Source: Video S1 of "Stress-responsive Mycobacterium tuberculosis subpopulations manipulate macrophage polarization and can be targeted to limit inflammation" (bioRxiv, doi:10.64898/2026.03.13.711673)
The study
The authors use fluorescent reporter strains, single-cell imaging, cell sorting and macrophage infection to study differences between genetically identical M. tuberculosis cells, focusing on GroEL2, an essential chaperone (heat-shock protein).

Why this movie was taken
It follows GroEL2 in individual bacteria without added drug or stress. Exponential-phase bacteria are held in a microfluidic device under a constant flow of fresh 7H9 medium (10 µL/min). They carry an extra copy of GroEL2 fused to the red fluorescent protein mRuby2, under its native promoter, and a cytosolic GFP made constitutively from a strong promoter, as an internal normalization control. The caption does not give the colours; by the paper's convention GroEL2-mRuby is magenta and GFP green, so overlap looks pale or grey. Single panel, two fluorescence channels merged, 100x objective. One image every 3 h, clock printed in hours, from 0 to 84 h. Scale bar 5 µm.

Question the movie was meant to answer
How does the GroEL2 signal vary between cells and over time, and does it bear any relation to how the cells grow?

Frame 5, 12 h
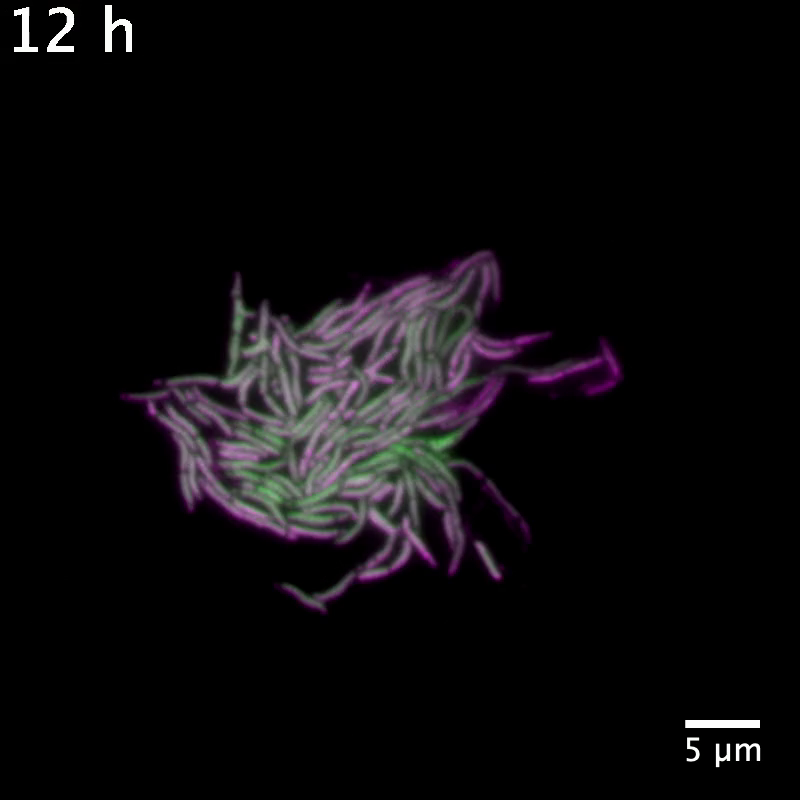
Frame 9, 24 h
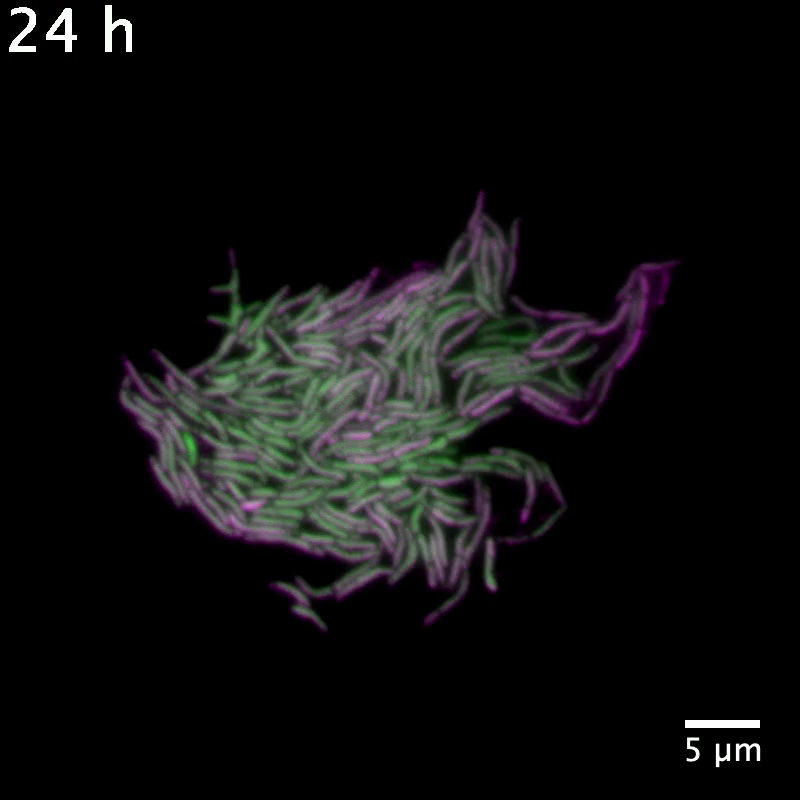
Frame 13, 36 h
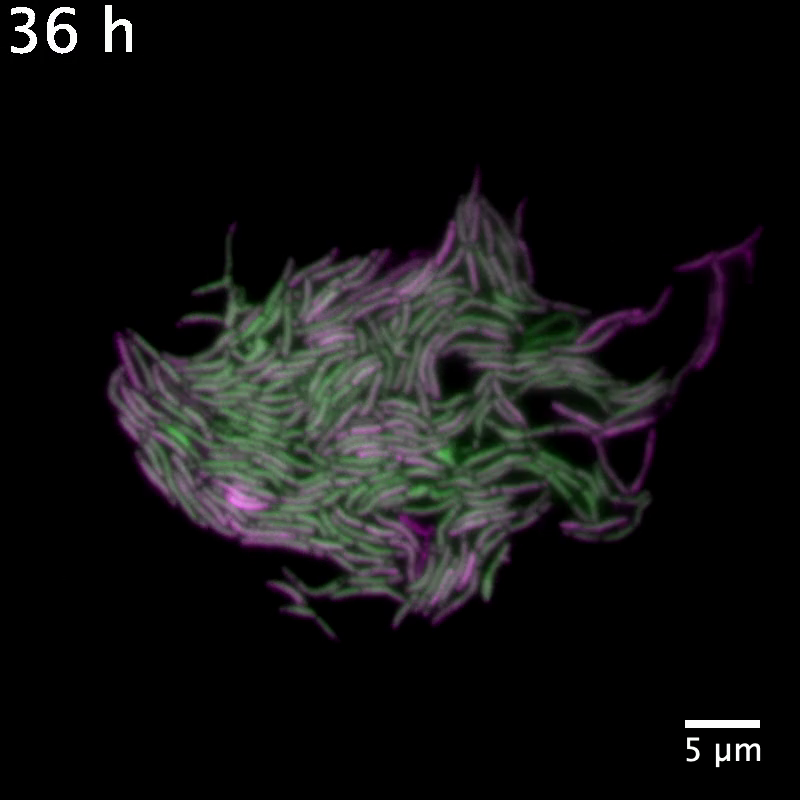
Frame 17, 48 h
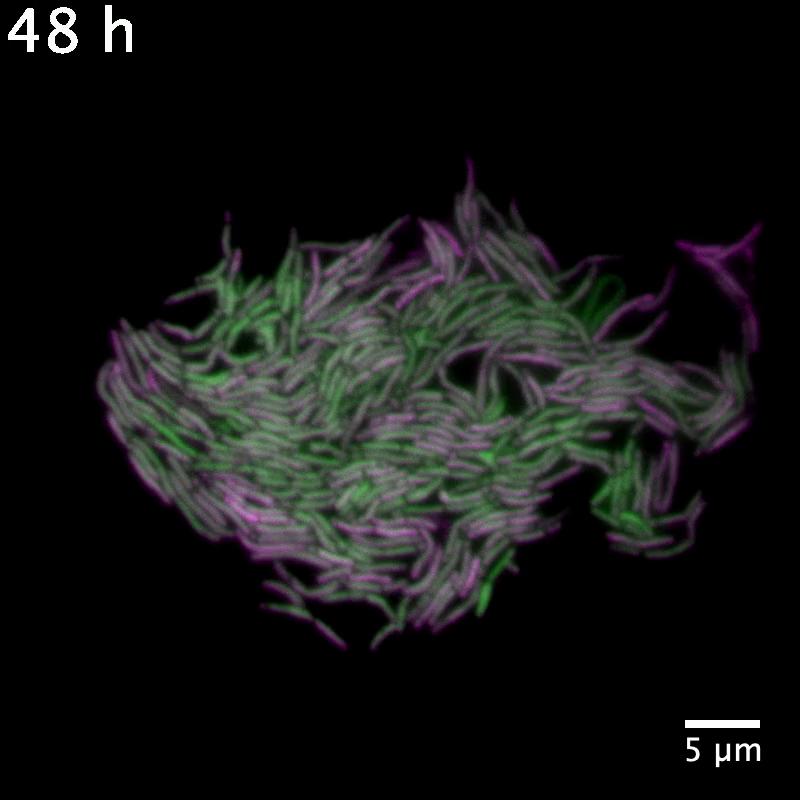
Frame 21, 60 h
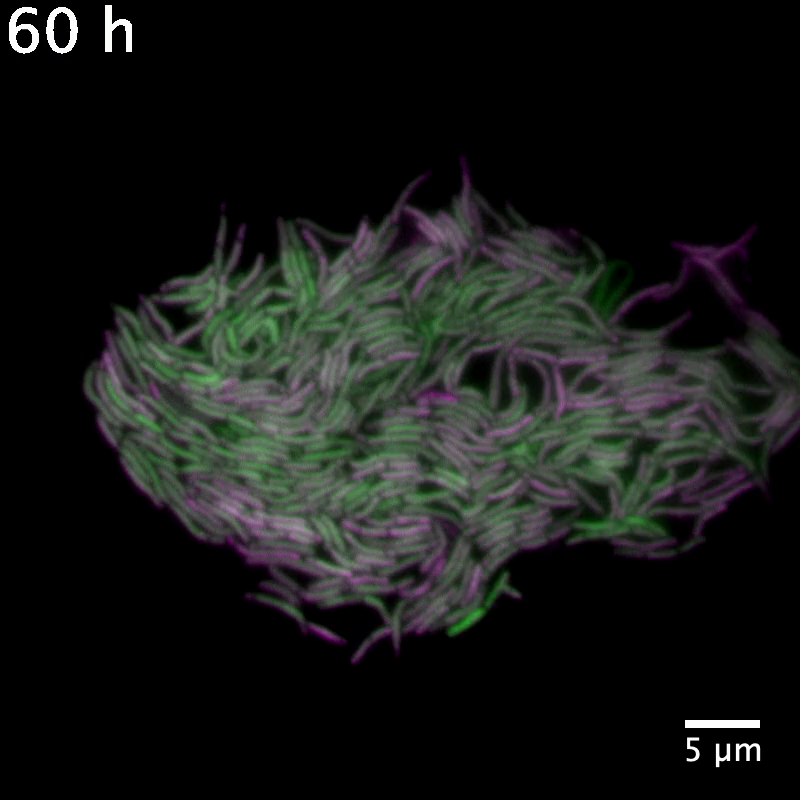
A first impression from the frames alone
Rods lose cytosolic GFP within one 3 h interval but keep GroEL2-mRuby2, sometimes in touching pairs. Seen: rods with both reporters become nearly GFP-free between 33 and 36 h while their GroEL2 signal hardly changes. By 39 h only a faint GroEL2 remnant is left. A bent pair at the left edge looks similar at 3 h. Growth dilution cannot remove a stable cytosolic protein this fast. Inference: the envelope may become leaky by size, so that free GFP escapes while GroEL2 in larger assemblies, bound to clients or aggregated, is retained for a time. A high GroEL2:GFP ratio would then mark a damaged or dying cell rather than chaperone induction. Loss in touching rods could mean sisters share a fate. GFP quenching by acidification, or cells moving in depth between two channels with different focus, could look the same.

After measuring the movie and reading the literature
Few TB bacteria suddenly lose GFP, keep chaperone
At two clear sites in one unstressed colony of tuberculosis bacteria (and a third, doubtful one), rods lost nearly all their free green protein within three hours but still held their red-tagged chaperone for a few hours more, which looks like cells becoming leaky, although nothing in the movie proves that they died.

A few rods in this unstressed colony lose their green reporter abruptly while the red GroEL2 fusion stays. The count is small: two clear sites and one weaker one in 28 intervals, about five rods in roughly 11,000 cell-intervals, in one movie.

At the first site two touching rods fell from green 106 and 76 to 12 and 24 between 33 and 36 h, with red 95 and 80 going only to 90 and 72. Neighbours kept about 80% or more of their green. Colony-wide, green there changed by -3.96 log2 units against a spread of 0.15. Green-poor red pixels went from 0 to 649, while two control windows had none in 17 frames. A bent chain at the left edge behaved alike from 0 to 3 h, although clipped green weakens its statistic. At the third site green halved, but red rose and did not fade for 12 h.

What went against the reading must be said plainly. In a looser scan, 5 of 12 green losses were back to normal by the next frame, so a single frame of green loss can be focus or tracking. The same scan, which follows pixels rather than rods, did not show the red fading that hand tracing and the fixed windows show; neighbours sliding into the gap explain this at the first site, but the fading is less secure than the green loss. Part of the fading at the left edge is colony-wide.

The simplest biology is loss of envelope integrity in a few cells. Lysis with fluorescence loss is known in M. smegmatis (PMC6266593), and GFP loss goes with propidium iodide uptake in phage lysis (PMC13484751). No dye, phase image, z-stack or free-mRuby control is available, so death and any GroEL2-specific retention are untested. Size alone is a weak reason for the lag, because the source describes M. tuberculosis GroEL2 as mainly dimers or monomers; foci or wall association would serve equally.

The broader claim, that a high GroEL2:GFP ratio marks a dying cell, is not supported. The source's exponential-phase ratios do not exceed about 1.8 in 441 cells, and its growth correlation for this experiment uses red alone. The surviving caution is narrow: a normaliser can be lost before the protein it normalises. I found no mention of these events in the text, supplement or Figures 3-5 and S3-S5. What is left as new is the lag between two proteins in untreated M. tuberculosis, and one suggestive touching pair.

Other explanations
1. Focus or movement in depth: about 10% for A/B, 45% for C. For: 5 of 12 scanned green losses reverse by the next frame; edge rods fell from green 65 to 30 and returned to 87; single plane. Against for A/B: red shape and level kept, hand-traced rods stay green-poor, neighbours sharp.
2. Channel offset and green clipping: real; make magenta rims, exaggerate low green values, but do not make a whole rod lose green while its neighbours do not.
3. Bleaching, dilution, display scaling: excluded, neighbours unchanged.
4. Green quenching by acidification: about 10%. For: red retained, and C keeps red. Against: red decline at A; sfGFP needs markedly acid pH (established knowledge). Not testable here.
5. Selective GFP breakdown in a live cell: about 5%; no evidence.
6. Chaperone rise at the time of loss: C only (74 to 106), not A (95 to 90) or B (170 to 142); 1 of 3, and C's rod identity is uncertain.

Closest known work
Nearest, opened: PMC6266593, M. smegmatis on chip with isoniazid: cells that lysed lost their fluorescence. Same: time-lapse loss of a cytosolic fluorescent protein read as lysis. Differs: drug, species, no second protein followed.
PMC13484751 (opened, 4,312-character record): phage D29, GFP loss with propidium iodide uptake. Differs: phage, no retained protein.
PMC11099131 (opened, passages): same group's RecA-GFP and cytosolic mCherry reporter; passages returned do not describe this.
PMC5399554, PMC10952152, PMC6068192, PMC12038026: openings only, not opened; context.
Left as new: untreated M. tuberculosis, and a lag between loss of GFP and of a GroEL2 fusion. Not found in searches 21-24, 27-29, 33, 34, 37, which match titles and abstracts only.

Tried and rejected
Edge rods at 45 h: green recovers. Patch at frames 4-5: recovers to 1.11, with a reverse-colour patch beside it; tracking error. Three other scanned patches recover or are parts of these; four weaker ones (green 0.51-0.62) that stay low were not traced by hand and are not counted. Reverse search (red lost, green kept, <0.45): 3 patches of 73-144 px at fast-moving cells. Magenta tail and rims: long-lived, at least partly offset and clipping. Freshly divided pair emptying together: not supported at A, where the rods look separate for at least 9 h before. Growth arrest before loss: identity too uncertain. First optical-flow run stopped at frame 16 and was rerun.

